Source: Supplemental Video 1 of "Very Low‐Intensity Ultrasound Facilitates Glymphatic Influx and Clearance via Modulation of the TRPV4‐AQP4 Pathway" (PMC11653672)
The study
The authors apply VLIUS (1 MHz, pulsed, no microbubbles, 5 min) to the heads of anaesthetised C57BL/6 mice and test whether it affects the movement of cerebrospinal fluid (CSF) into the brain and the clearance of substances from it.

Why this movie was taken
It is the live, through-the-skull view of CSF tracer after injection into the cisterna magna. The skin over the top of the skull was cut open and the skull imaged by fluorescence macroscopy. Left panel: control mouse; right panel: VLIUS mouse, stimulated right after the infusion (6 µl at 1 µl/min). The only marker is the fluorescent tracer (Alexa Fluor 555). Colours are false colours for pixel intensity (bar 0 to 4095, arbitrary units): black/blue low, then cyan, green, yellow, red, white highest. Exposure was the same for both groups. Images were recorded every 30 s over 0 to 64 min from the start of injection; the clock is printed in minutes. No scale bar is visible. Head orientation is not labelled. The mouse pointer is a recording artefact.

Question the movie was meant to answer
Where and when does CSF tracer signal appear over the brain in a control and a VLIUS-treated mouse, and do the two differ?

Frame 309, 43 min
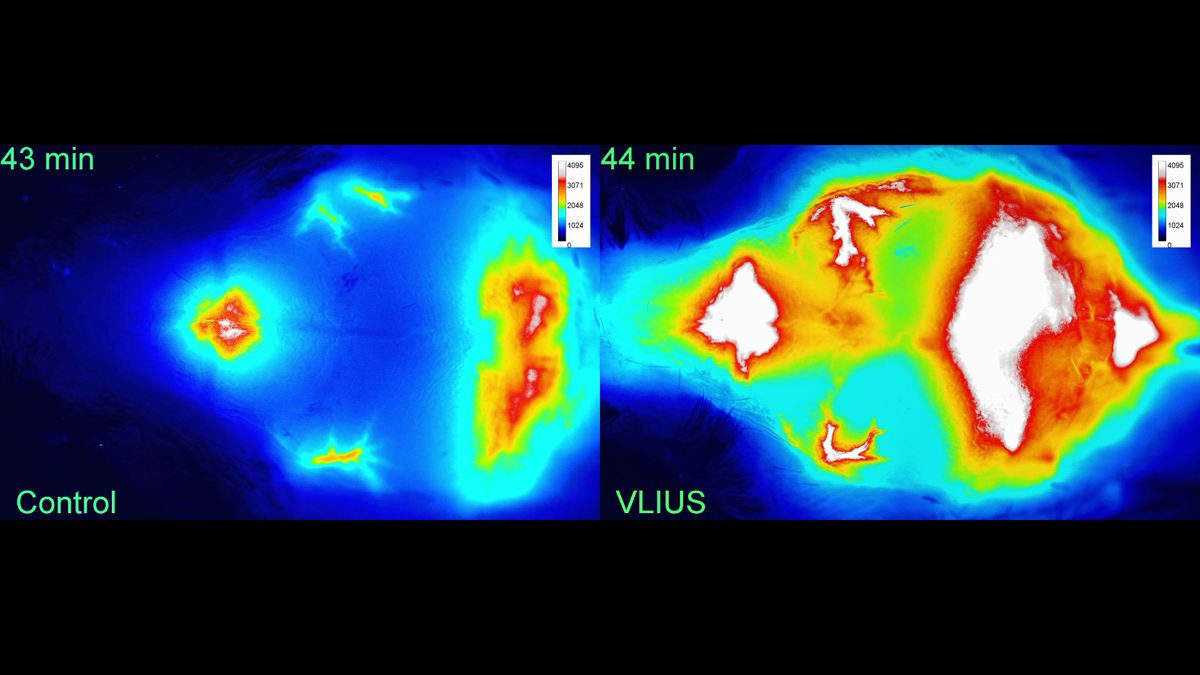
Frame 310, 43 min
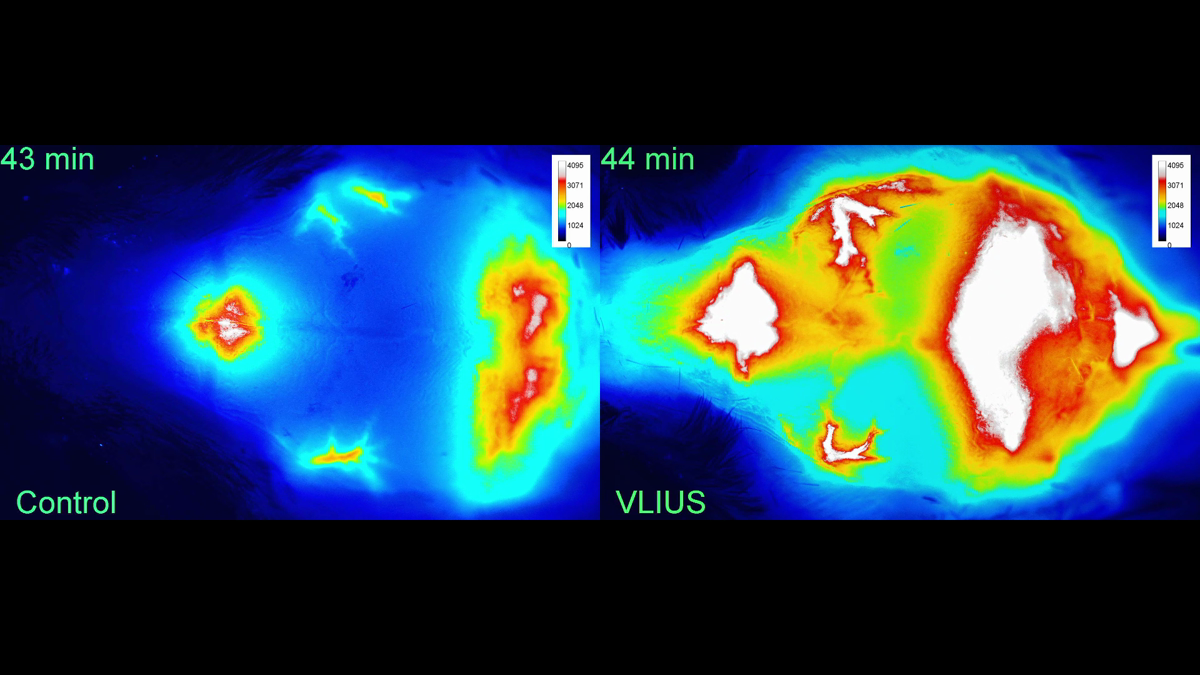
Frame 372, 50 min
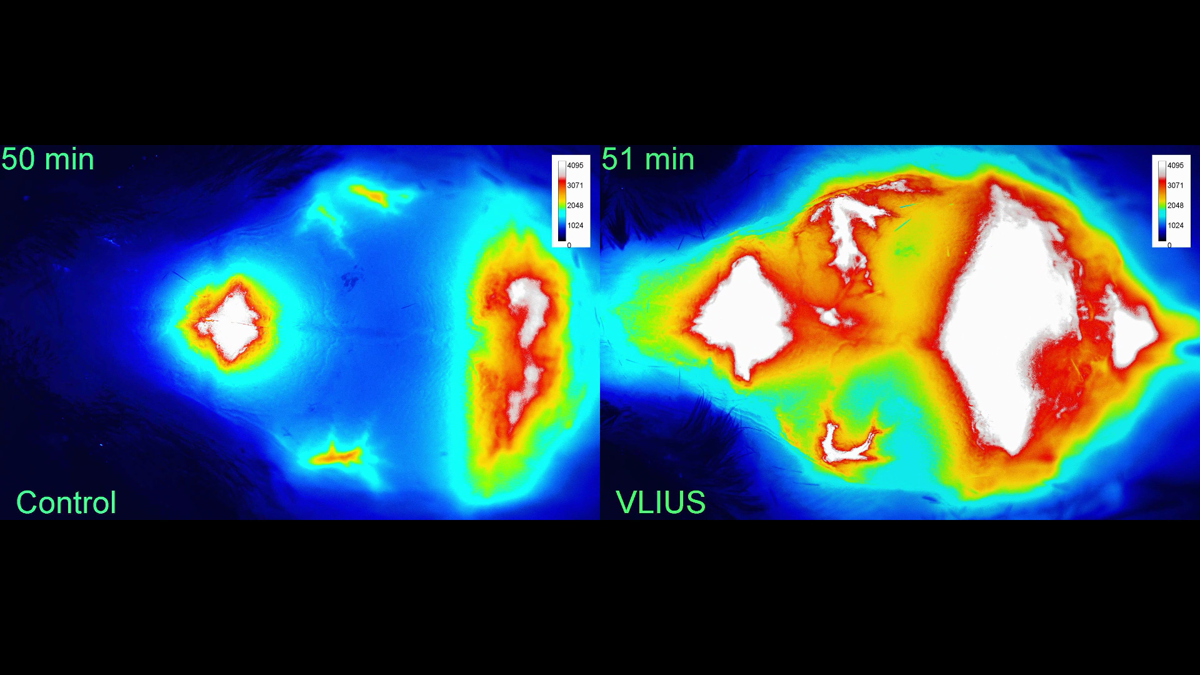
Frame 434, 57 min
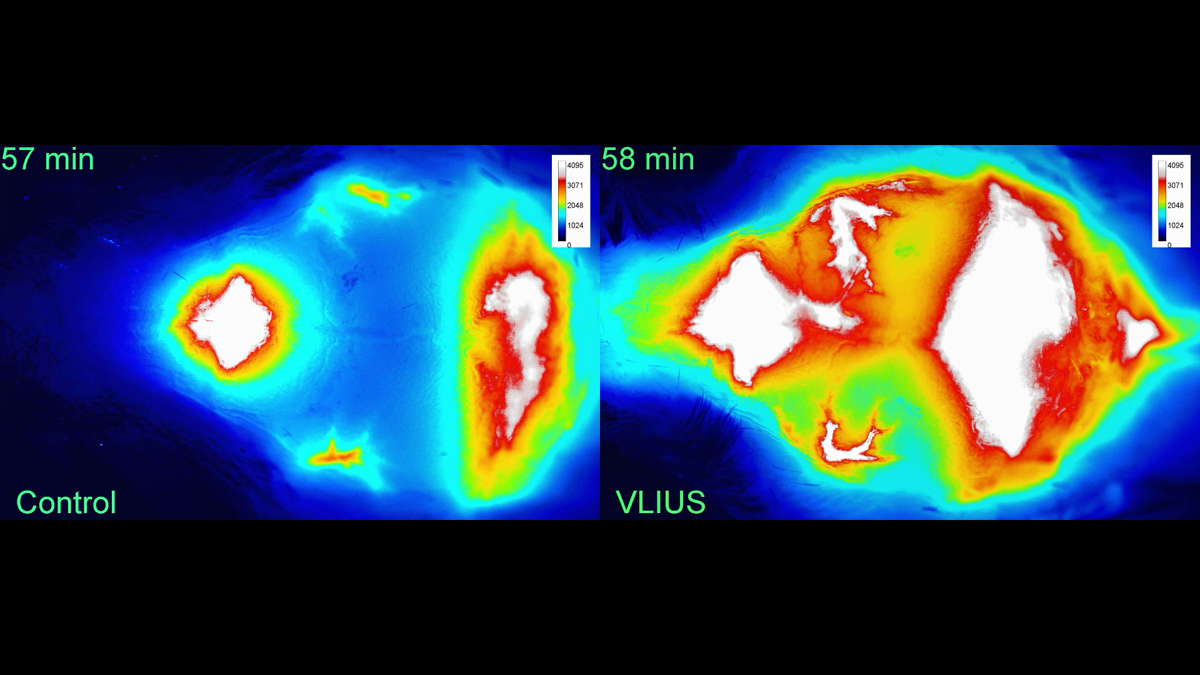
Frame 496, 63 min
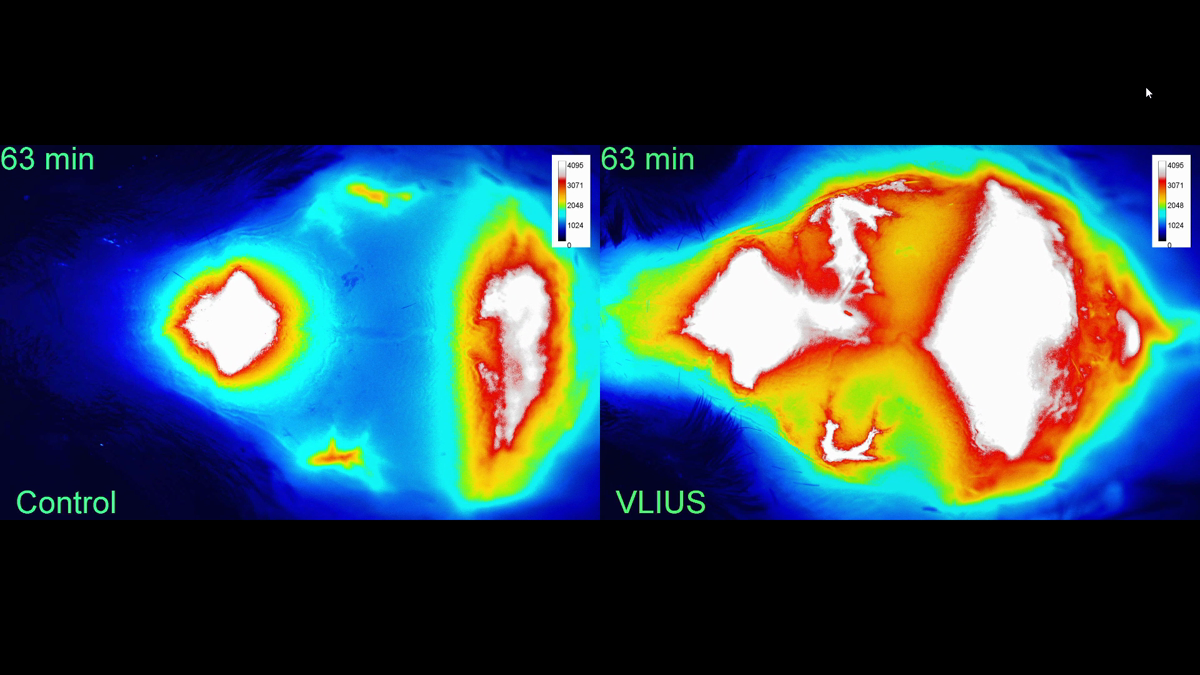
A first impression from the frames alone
A separate midline spot forms and then bridges the frontal pool and lateral branch. Seen: a compact spot appears at about 46 min, saturates by about 49 min, joins the frontal focus by about 56 min and is linked to the lateral branch by 63 min. A separate peak is not expected from light scattered from the two ends. The control has no equivalent, even with a saturated frontal focus. Inference: tracer may be collecting near bregma in dural, perivenous or sutural spaces, perhaps where bridging veins meet the sagittal sinus, an anatomically plausible CSF to dura exchange site. Leakage through the suture onto the bone is a strong alternative.

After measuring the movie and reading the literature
A separate tracer spot forms beside the midline
In the one ultrasound-treated mouse filmed, tracer built up as a separate spot on one side of the midline before linking to brighter areas, and it was still there after the skull surface was visibly disturbed once; its depth and cause are untested.

Untested first: vessel type, depth and entry into dura cannot be judged from this movie, and a test for twin bright rails along the connecting strand was not specific (7-9 of 9 positions on the strand, but 2-8 of 9 on shifted lines). The cause is therefore inference.

What is seen is firm but comes from one animal. In 1 of 1 VLIUS mouse, on one side, a compact peak stands beside a dark axial band, about 25 px rostral of the suture crossing. It is distinct by about 42 min, earlier than first reported, and from 44 to 55 min it beats the brightest point of a surrounding ring in 22 of 23 images; later it is clipped and merged (3 of 18). It contains the fastest-brightening pixel of its neighbourhood, 163 units/min against a median of 64. Scattered light cannot make such a peak. The control shows none in 110 images, even with an equally large frontal pool.

That control says nothing about ultrasound, however. Its bregma region ends at a brightness the VLIUS mouse passed at 24.5 min, when the VLIUS mouse had no spot either.

Two corrections. There are two objects: an older node on the suture crossing, visible from 11 min, and the later spot. And the final white bridge is partly palette, which pales above about 3250; the strand is only 3488 at 63 min. Vessel-like tracks do converge on the spot.

The movie holds something like the proposed rinse test. At 51-52 min tissue dims for one image and recovers, hair-like shadows vanish and a dark bar appears. Spot contrast over its ring median is 1021, 1140 and 1018 before, during and after, which argues against loose tracer on bone. But over the ring maximum it falls from 685 to 444, the spot is partly clipped (28% before, 59% after), and nobody recorded what was done. Support is moderate.

Best reading, 0.60: tracer beneath the skull where surface vessels meet near the midline; artery or vein unknown. Leakage (0.20) and suture, marrow or dural tracer (0.18) remain.

Figure 1G shows the spot and link without comment; the graphical abstract repeats it and Figure 2 does not show the skull. PMC6338719 already reported tracer passing from MCA branches to large dorsal veins in some living mice. Only the timing, a focus brightening before its links, is left as new. A vessel-labelled sham series at matched tracer load, rinsed on record, would settle it.

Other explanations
(1) Arterial junction (anterior/middle cerebral branches): the strand starts at the lateral MCA-like tree and the source paper calls this signal arterial; against a simple front, the spot outpaces the strand. About 0.25, within the 0.60. (2) Leakage or tracer film on the bone: for, open scalp, a glowing suture node from 11 min, a diffusely brighter hemisphere, and a surface event at 51-52 min; against, the spot is off the suture node, stays fixed and persists. The event is not known to be a rinse and the spot was part-clipped. About 0.20. (3) Tracer in suture, marrow or dura, including actual CSF-to-dura passage: fits the early node better than the spot; not excluded. About 0.18. (4) Scattered light from two bright ends: rejected, 0.02; ring-maximum contrast up to 685, control with an equal frontal pool has no peak in 110 images. (5) Palette: explains the white look of the final strand, not the spot. (6) VLIUS effect: untestable, one mouse per group and unmatched local tracer load.

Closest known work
Nearest: PMC6338719 (opened): through-skull imaging in living anaesthetised mice; tracer along MCA branches and 'in some mice' spreading to large veins such as the dorsal middle and dorsal rostral cerebral veins (Fig 4e, Movie 3). Same preparation type; differs in ventricular infusion and no ultrasound. What is left as new: only the timing, a focal parasagittal peak that brightens before its links, in 1 mouse. PMC5681558 (opened): tracer around both arteries and veins dorsally by 60 min; no filling of dural lymphatics along the sagittal sinus. PMC11291892 (opened): perivascular spaces appear as two spaces beside arteries and veins; my rail test did not establish this here. PMC9253621 (opened): fixed-tissue tracer deposits along the superior sagittal sinus and rostral sinus confluence. PMC6969040 (search listing only): tracer efflux to human parasagittal dura. Arachnoid cuff exit points are recalled from memory only; searches 21 and 32 did not find that paper.

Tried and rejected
Rails as proof of a vessel sheath: not specific against shifted lines. Control as evidence of a VLIUS effect: at matched local brightness VLIUS has no spot either. Light scatter. Motion. Merging spot and early suture node: separate peaks 20-25 px apart. Frames 373-378 as a repeated earlier frame: nearest match still differs by 102 against 10-34 for normal neighbours. Event as a proven rinse: Methods mention none. Spot fed only along the strand: it rises twice as fast as the strand. Mirror side: low, 2442 against 3380 at 47.6 min.

